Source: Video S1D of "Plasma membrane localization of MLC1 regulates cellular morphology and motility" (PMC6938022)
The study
The authors express the human membrane protein MLC1, mutated in a childhood leukodystrophy (megalencephalic leukoencephalopathy with subcortical cysts), in COS-7 cells and study its effects on cell shape and movement. They compare GFP alone, wildtype MLC1-GFP and two patient-derived mutants, P92S-GFP and S280L-GFP.

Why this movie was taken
It is one of four matching live recordings, one per construct, used to follow single cells. Here, transiently transfected COS-7 cells express the S280L mutant fused to GFP at its C-terminal end. Green is GFP fluorescence and reports the tagged protein; untransfected cells carry no label. Single panel, 4 frames per hour (15 min apart); the printed clock reads hours:minutes, from 00:00 to 13:45. The blue line is a drawn overlay, presumably the manually tracked path of a cell (tracking was done in ImageJ). Display contrast differs between the first and last frames. No scale bar is visible.

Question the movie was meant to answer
How do individual cells expressing this mutant move over time, and over what area?

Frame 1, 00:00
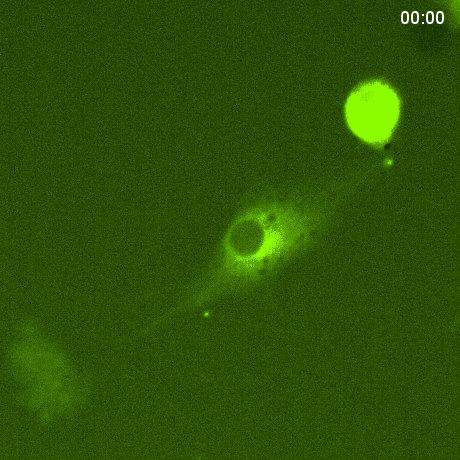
The central COS-7 cell, a fibroblast-like line from monkey kidney, is making the S280L mutant of MLC1 and holding much of it in membranes around the nucleus. MLC1 crosses the membrane eight times (PMC8633789), so it is made in the ER and passes through the Golgi before reaching the surface; in HeLa cells, S280L reached the surface three to four times less than wildtype (PMC8446001). Here the tagged protein is excluded from the round nucleus and concentrated on one side of it, fading outward with no distinct rim at the cell edge. That fits ER and perhaps Golgi, though without organelle markers, and with dim thin margins, surface protein cannot be ruled out.

Such cells crawl by pushing the front out with branched actin, gripping the substrate through adhesions and pulling the rear in with myosin. The experiment asks how far and over what area cells carrying this mutant move, for comparison with the other constructs.

At the start the central cell is adherent and elongated, with faint tapering extensions at both ends and no obvious front. Small dark gaps beside its nucleus are probably vacuoles. A neighbour is compact, rounded and saturated with signal, so it may be mitotic, poorly attached or dying; another is dim, blurred and lumpy, so it may be blebbing or out of focus. One still image cannot show movement.

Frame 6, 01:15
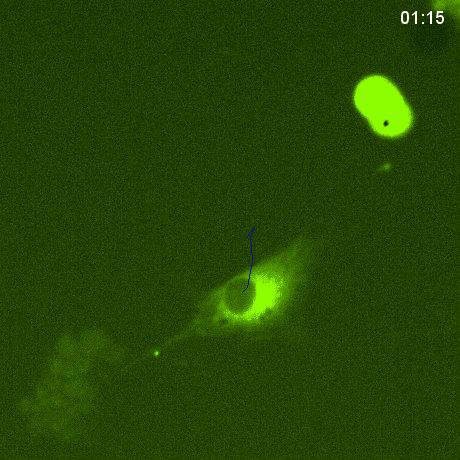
The central cell has lost its hold at one end and its body has moved quickly away. The extension toward the rounded neighbour narrowed to a thread by 00:30 and was barely visible by 00:45, leaving a small labelled fragment where its tip had been, either torn off at a stubborn adhesion or still held by a strand too thin to see. A faint margin also spread from one flank by 00:30 and lay ahead of the body by 01:00. The nucleus barely moved until 00:30, then travelled nearly two nuclear diameters by 01:00 and slowed. It moved obliquely to the cell's long axis, so tension released along the extensions cannot be the whole explanation; a failing grip together with pull from the new front fits better, though neither force is measured. MLC1-S280L stays on the same side of the nucleus; its stronger signal may reflect a thicker, more compact cell.

The rounded neighbour now has two similar lobes with a waist between them, which favours mitosis entering cytokinesis over death. The dim neighbour keeps changing its lobes, so it may be blebbing or out of focus.

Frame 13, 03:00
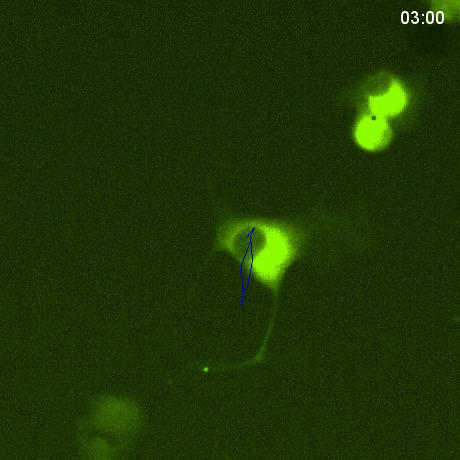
The central cell has reversed and crawled back almost to where it began, so it has covered distance with little net displacement. The extension toward the dim neighbour thinned to a thread by 01:45 while the nucleus nearly stalled. By 02:30 faint thin processes reached out the opposite way, and the body followed, its nucleus moving over one and a half diameters by 03:00. Protrusion preceding translocation suggests new actin-driven adhesions took the load, with myosin probably pulling the body toward them. The trailing tail is sharply bent, as if still anchored at the bend. MLC1-S280L stays on the same side of the nucleus despite the reversal.

The bright fragment beyond the lost extension moved back and met the new processes by 02:45, so it was probably still tethered by an unseen strand, although capture by the new processes is possible.

The dividing neighbour became two rounded daughters by 01:30. By 02:30 one showed a nucleus-like dark zone and faint margins, consistent with nuclear reassembly and respreading. The dim neighbour's lobes became fewer and larger; it may be dying.

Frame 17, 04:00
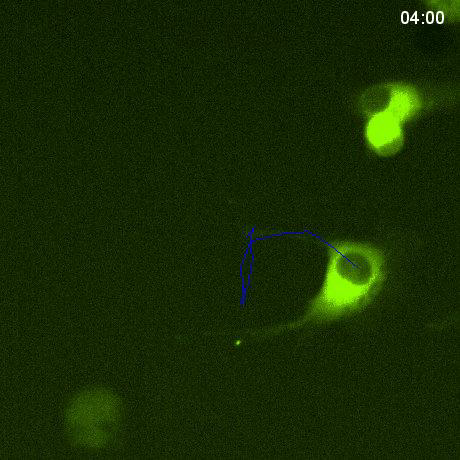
The central cell has switched from shuttling to persistent crawling. Its nucleus travels about four diameters in the hour at a fairly even pace, so its path now opens into new territory. A faint sheet lay ahead of it at 03:00, and the body followed; another faint margin lay toward the tail side by 03:30, and the body then turned that way. Steady advance fits protrusion and rear release in balance, unlike the first burst. The opposite protrusion narrowed to a faint strand that still trails behind at 04:00, probably a retraction fibre. The bent tail straightened between 03:30 and 03:45, so the hold at the bend probably gave way.

The MLC1-S280L pool did not keep its side of the nucleus this time: it began ahead and now lies behind, toward the tail. The nucleus may have moved around it, or the pool repositioned; either way, a leading pool is not needed for crawling.

The flatter daughter extends a faint process, and its sister now shows a dimmer, nucleus-like zone, suggesting later recovery from mitosis. The dim neighbour has rounded into one mass without spreading.

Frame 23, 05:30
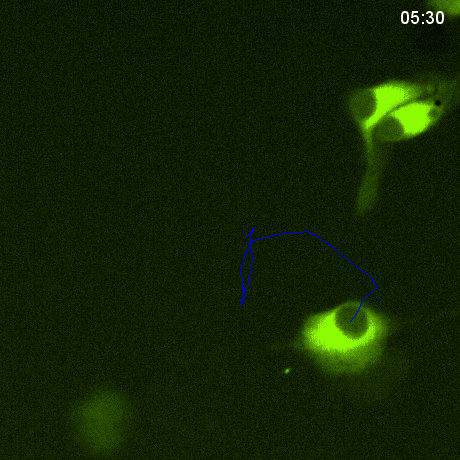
The central cell has lost its persistence and turned, apparently because two rear attachments still hold it while its front is replaced. It crawls on until about 04:30, trailing its old tail and the faint strand left on the side it came from. That strand shortens and thickens at its tip by 04:30 and is nearly drawn in by 04:45, when the body is triangular, held at those two corners, with a faint sheet at the third. The nucleus has swung back toward the tail side, and its pace then falls to roughly a quarter of the previous hour's rate, as expected if the corners pull against each other. By 05:30 the old tail and the strand are mostly withdrawn and a faint, broad sheet has spread ahead, probably a new actin-driven front. The MLC1-S280L pool again leads, chiefly because the cell changed heading, with the nucleus near the rear edge.

Both daughters now show clear nuclei, strengthening the case for completed mitosis. The flatter one extends a long, broad-tipped process toward the central cell; its sister shifts aside and elongates after 04:45. The dim neighbour stays rounded.

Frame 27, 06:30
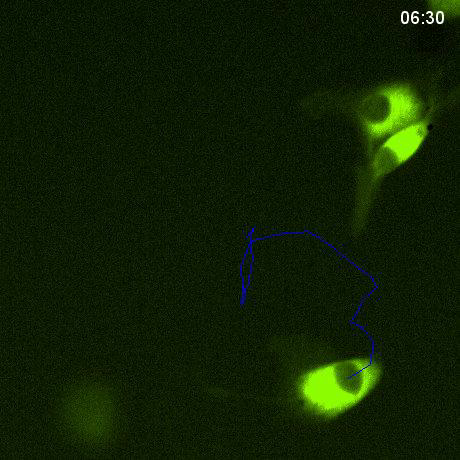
The central cell keeps turning because it replaces one front before settling on another. Its nucleus first moves obliquely, then toward the broad sheet seen at 05:30, and after 06:15 swings toward the MLC1-S280L pool. It covers over two nuclear diameters, with larger steps late on. Faint sheets ahead at 05:45 and 06:00 have faded by 06:30, when a new one spreads from the opposite flank. Protrusions therefore look short-lived, which would explain the crooked path; the new sheet may set up another reversal.

The remnant of the old tail stretches into a thin tether by 06:00, probably a retraction fibre. A separate bright spot, which has accompanied this tail from the start, lies on the tether at 06:00 and beside the body at 06:15, then is hidden at 06:30. It may have been drawn in, or may simply lie over or under the saturated cell.

The flatter daughter puts out a second faint process, while its sister elongates and slides along the first, so they are beginning to separate. The dim neighbour shifts back and forth without spreading, consistent with weak adhesion.

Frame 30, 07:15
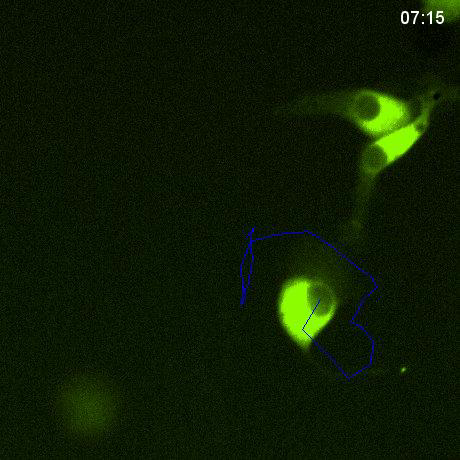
The central cell commits to the front that was just forming and makes its fastest sustained run so far, its nucleus covering over three nuclear diameters in 45 minutes. The faint sheet on its flank widens by 06:45, and the nucleus follows with its largest step by 07:00. The sheet then shifts to another side, and by 07:15 the cell has turned after it, back inside the loop it had traced. Protrusion again precedes movement, so actin-driven fronts probably set the heading. The thin tether is gone by 07:00, leaving less drag, while the MLC1-S280L pool now lies beside and behind the nucleus.

The bright spot that reached the cell at 06:15 emerges from the opposite edge at 06:45 and keeps moving the same way at a nearly constant pace of almost one nuclear diameter per frame, although the cell is heading elsewhere. It is therefore more likely a loose particle, perhaps carried by an unlabelled cell, than part of the central cell.

The flatter daughter draws its second process out longer. Its elongated sister's tip now overlies the process toward the central cell, so ownership is less clear than before. By 07:15 that process reaches the edge of the central cell's sheet.

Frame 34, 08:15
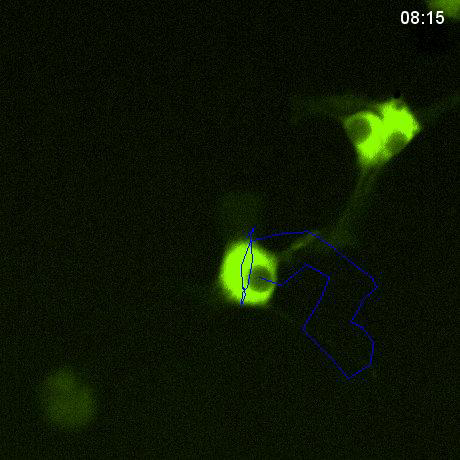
The central cell has turned away from the daughters and crawled back onto its starting ground, so hours of travel leave it with little net displacement. Its nucleus covers more than three nuclear diameters in the hour. It heads toward the daughters until 07:30, when a faint sheet appears on its far flank, and the body follows that side. The daughters' broad-tipped process had already reached the edge of its previous sheet at 07:15 and lies close to the body at 07:30–07:45. Contact before the new front fits contact inhibition of locomotion, but the cell has made similar turns with no labelled neighbour near, so the link is unproven. By 08:15 a bent strand seems to bridge the cells, either that process or a retraction fibre. The MLC1-S280L pool leads, with the nucleus near the rear; another sheet now spreads from a different flank.

The daughters draw together instead of separating further, and their boundary is unclear by 08:00. Saturated signal cannot distinguish overlap from fusion. The dim neighbour looks two-lobed again, still unspread.

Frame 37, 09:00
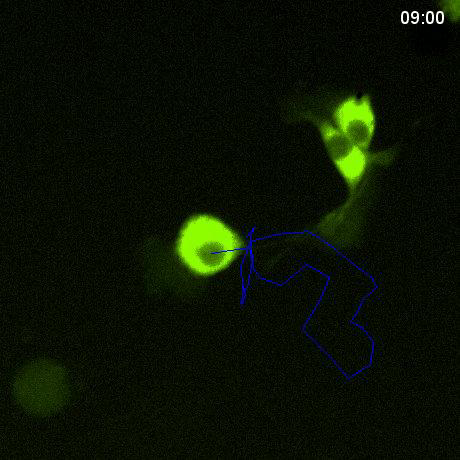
The central cell has left its old ground for territory outside its earlier loop, because its leading front keeps moving around its edge. Its nucleus first creeps toward the faint sheet present at 08:15; by 08:45 the sheet has shifted to the flank facing away from the daughters, and the largest step, over one nuclear diameter, follows it by 09:00. By then the sheet lies further round, so another turn is possible. The MLC1-S280L pool still leads at 08:45 but surrounds the nucleus more evenly by 09:00. The rear tapers toward the daughters as the bridging strand fades, so release of that hold probably helped the final step.

The daughters' nuclei now lie almost touching, with MLC1-S280L mainly at opposite ends and no clear boundary; tight overlap and a shared cytoplasm both remain possible. Their far process thins and shortens while a broad one fans toward the central cell and the pair shifts that way, so contact has not repelled them. The dim neighbour drifts, rounded and unspread.

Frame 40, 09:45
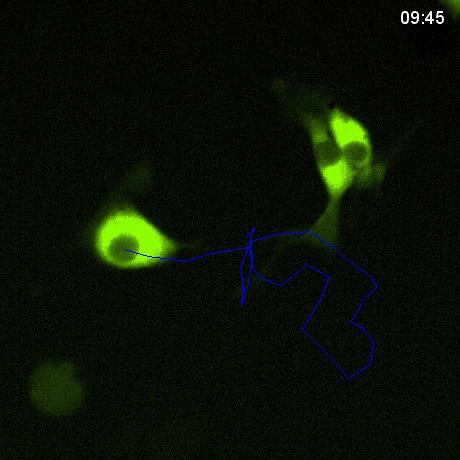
The central cell stays polarised away from the daughters and crawls into new ground, its nucleus covering about three nuclear diameters with the largest step between 09:15 and 09:30. Its sheet does not keep circling in one direction: it swings back across the front by 09:15 and extends as a narrower process from the flank by 09:45. The path bends mildly after it, so the turn I thought possible was only a small deviation. A tapered rear with a faint trailing strand suggests myosin is steadily retracting the back, keeping front and rear distinct. The nucleus has shifted forward, leaving much of the MLC1-S280L pool beside and behind it, again showing that crawling does not need a leading pool.

A faint curved strand stays near the daughters' fan as the central cell leaves, so it is more probably their process. Their fan narrows to a stalk, and a dark cleft now separates their upper bodies, favouring tight overlap over fusion. The dim neighbour drifts, still unspread.

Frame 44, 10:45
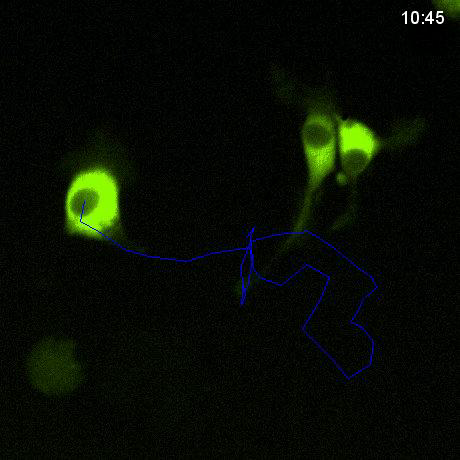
The central cell keeps its outward course until 10:30, then steers sharply toward its newest front. Its nucleus covers a little over two diameters in the hour, slower than the preceding run. Faint protrusion shifts to the forward side by 10:00, splits into two prongs by 10:15 and narrows by 10:30; a broad sheet then lies on the adjacent flank at 10:45, with the body already turned toward it. Competing actin-driven fronts probably explain both the pace and the turn.

The trailing strand stretches by 10:15 and has largely gone by 10:30 without a forward burst, so it probably bore little tension. The rear is blunt by 10:45, and the MLC1-S280L pool, earlier behind the nucleus, now lies beside and around it.

A dark cleft now separates the daughters along their length, strengthening the case against fusion. One has a stalk continuous with the faint strand, supporting its assignment; its sister spreads a new process the opposite way, perhaps starting to pull apart. The dim neighbour still drifts, unspread.

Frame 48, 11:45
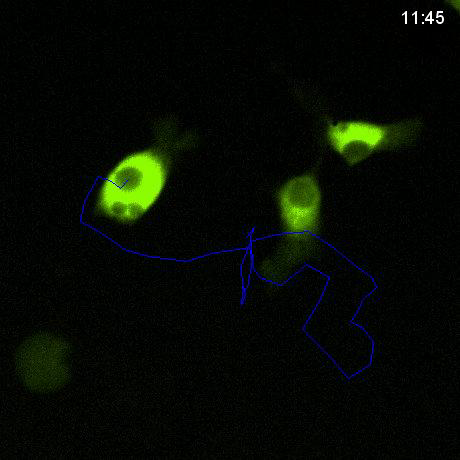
The central cell has turned back toward the daughters' side because its front keeps relocating. Its nucleus moves about one diameter by 11:00, then roughly half a diameter per frame. The faint sheet shifts to the daughter-facing flank by 11:00 and further rearward by 11:15, with the body following only slowly. By 11:45 that sheet has gone and a two-pronged protrusion lies on another flank, with the nucleus already heading that way, so brief competing fronts again probably limit progress.

A dark compartment excluding MLC1-S280L appears behind the nucleus by 11:00 and looks like two rounded ones from 11:30. These are probably large vacuoles that divided or came into view; their membrane identity is unknown.

The daughters' bodies have separated, arguing against lasting fusion, although a thin strand still links them at 11:45. The dimmer one replaces its narrow stalk with a broad sheet by 11:15, then its nucleus advances that way, quickest after 11:15, as its rear narrows to that strand. Its sister, expected to pull away, largely stays put. The dim neighbour remains rounded.

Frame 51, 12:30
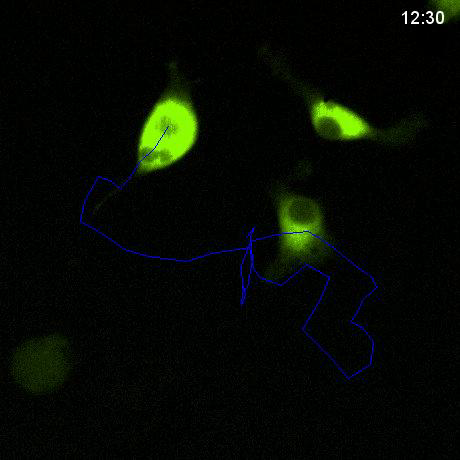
The central cell has regained persistence because one front has won. The two-pronged protrusion narrows to a single process by 12:00, and the nucleus follows in steps of roughly three-quarters of a diameter, slightly longer at the end, over two diameters in all. A thin strand drawn out behind it is probably a retraction fibre, left where the rear was still gripping; it does not visibly slow the cell. The dark compartments stay behind the nucleus and travel with it.

MLC1-S280L is no longer cleanly excluded over the nucleus, which looks small and mottled by 12:30. The cell has probably thickened, putting labelled membrane above or below it; early mitotic envelope breakdown is possible, but the cell is still polarised.

The brighter daughter no longer stays put: its nucleus shifts steadily toward a long process as the body stretches between two extensions. The dimmer daughter advances about half a diameter, but its sheet narrows and other flanks protrude, so its polarity is weakening. The dim neighbour remains rounded.

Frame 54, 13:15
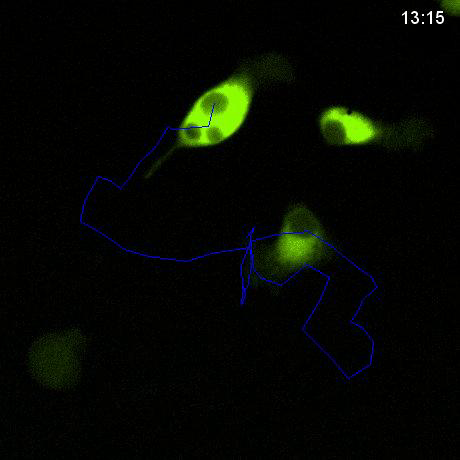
The central cell turns sharply because it drops its winning front and builds another, ending the persistence I described. By 12:45 its leading process has gone and the nucleus, now almost hidden by overlying MLC1-S280L, nearly stalls, while a faint sheet appears on the daughter-facing flank. The nucleus then jumps just over one diameter that way by 13:00, and nearly one more by 13:15 as the sheet moves round and the cell elongates behind it. The retraction fibre stretches while its tip stays almost fixed, then shortens as the tip comes forward, so that hold has probably released.

The nucleus clearly excludes MLC1-S280L again by 13:00, as expected if the thickened cell flattened; this argues against mitotic entry. Both vacuole-like compartments remain distinct.

The brighter daughter withdraws its process facing the central cell's new heading, and its nucleus swings toward the remaining sheet. Withdrawal began before visible contact, so repulsion is unproven. The dimmer daughter also loses a process and spreads oppositely. The dim neighbour drifts, still rounded.

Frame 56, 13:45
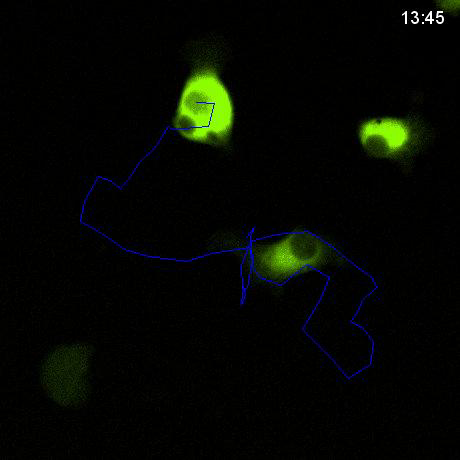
The central cell stalls and then repolarises yet again. It has lost its leading sheet by 13:30 and becomes compact, its nucleus hardly moving; by 13:45 a sheet spreads from an adjacent flank, and the nucleus shifts sideways by over half a diameter. The nucleus again looks small and mottled at 13:30, then enlarges as the cell re-elongates, which supports transient thickening, not mitosis. The retraction fibre fades and is gone by 13:45, completing rear release.

The daughters now behave independently. The brighter one crawls steadily away after its sheet, over one nuclear diameter, and its front broadens. The dimmer one's nucleus moves mainly by 13:30, then nearly stops while a faint process extends beyond the MLC1-S280L pool on the opposite side. The dim neighbour drifts, unspread.

Overall, the central cell's path is several times longer than its net displacement: it is motile, but short-lived fronts make it wander. Attributing that to S280L requires the other constructs and more cells.

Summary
COS-7 cells crawl by extending an actin-driven front, gripping the substrate and retracting the rear with myosin; here only the resulting movements are visible. MLC1-S280L stays mostly around the nucleus, consistent with ER and perhaps Golgi, though surface protein cannot be excluded. The matching wildtype recording instead shows bright puncta and labelled, spiky margins. The central cell almost lost one attachment by 00:45, moved quickly, and was nearly back at its start by 03:00. It then crawled persistently until about 04:30, turned repeatedly through 07:15, and regained its original ground by 08:15. From 09:00 it entered new territory, slowed among competing fronts at 10:45–11:45, ran again until 12:30, and then turned sharply twice. Faint sheets usually appeared before the nucleus followed, so short-lived fronts probably set its heading. A rounded neighbour formed two daughters by 01:30, with clear nuclei by 05:30. They crowded together around 08:15–09:00, had separate bodies by 11:45, and then moved independently. The dim neighbour drifted without spreading.

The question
The movie answers this clearly for one cell and partly for the mutant. Comparing the track at 05:30, 08:15, 11:45 and 13:45, the central cell alternates runs of an hour or so with stalls and sharp turns, and crosses its own path. Over 13:45 it travels about 36 nuclear diameters but ends fewer than five from its start. Its track spans about ten by nine nuclear diameters, and its outer envelope encloses roughly 55 nuclear areas. Without a visible scale bar, I cannot give absolute speed or area. In the matching recordings, the wildtype cell's track stays within its own body, whereas the GFP and P92S cells travel far, mostly one way. The S280L cell therefore lacks the near-stillness of the wildtype cell, but wanders more than the other two. That comparison rests on one tracked cell per construct, and equal magnification is assumed, so a mutant effect needs many more cells.

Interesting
1. The central cell's heading follows its newest sheet, whereas the MLC1-S280L pool lies ahead, beside or behind. Front turnover may therefore limit persistence independently of that pool's position. I am fairly confident for this cell, but not about mechanism. Imaging actin and Golgi markers at shorter intervals, with Rac or Arp2/3 inhibition, would test it.

2. Large compartments excluding MLC1-S280L appear by 11:00 and persist to 13:45. They could be swollen endosomes or macropinosomes; in other cells, S280L but not wildtype MLC1 caused enlarged LAMP1-positive endosomes and lysosomes (PMC8888484). Their presence is likely; a mutant effect is speculative, since overexpression or light stress could also cause them. Dextran uptake, LAMP1 or Rab markers and the other constructs would help.

3. The daughters differ in signal and behaviour by 11:45. Following their nuclei suggests the dimmer one is the daughter that respread first. Unequal plasmid or protein inheritance is possible, but the dimmer cell may simply be flatter. I am unsure. A co-expressed volume marker with unsaturated imaging of many divisions would distinguish these.

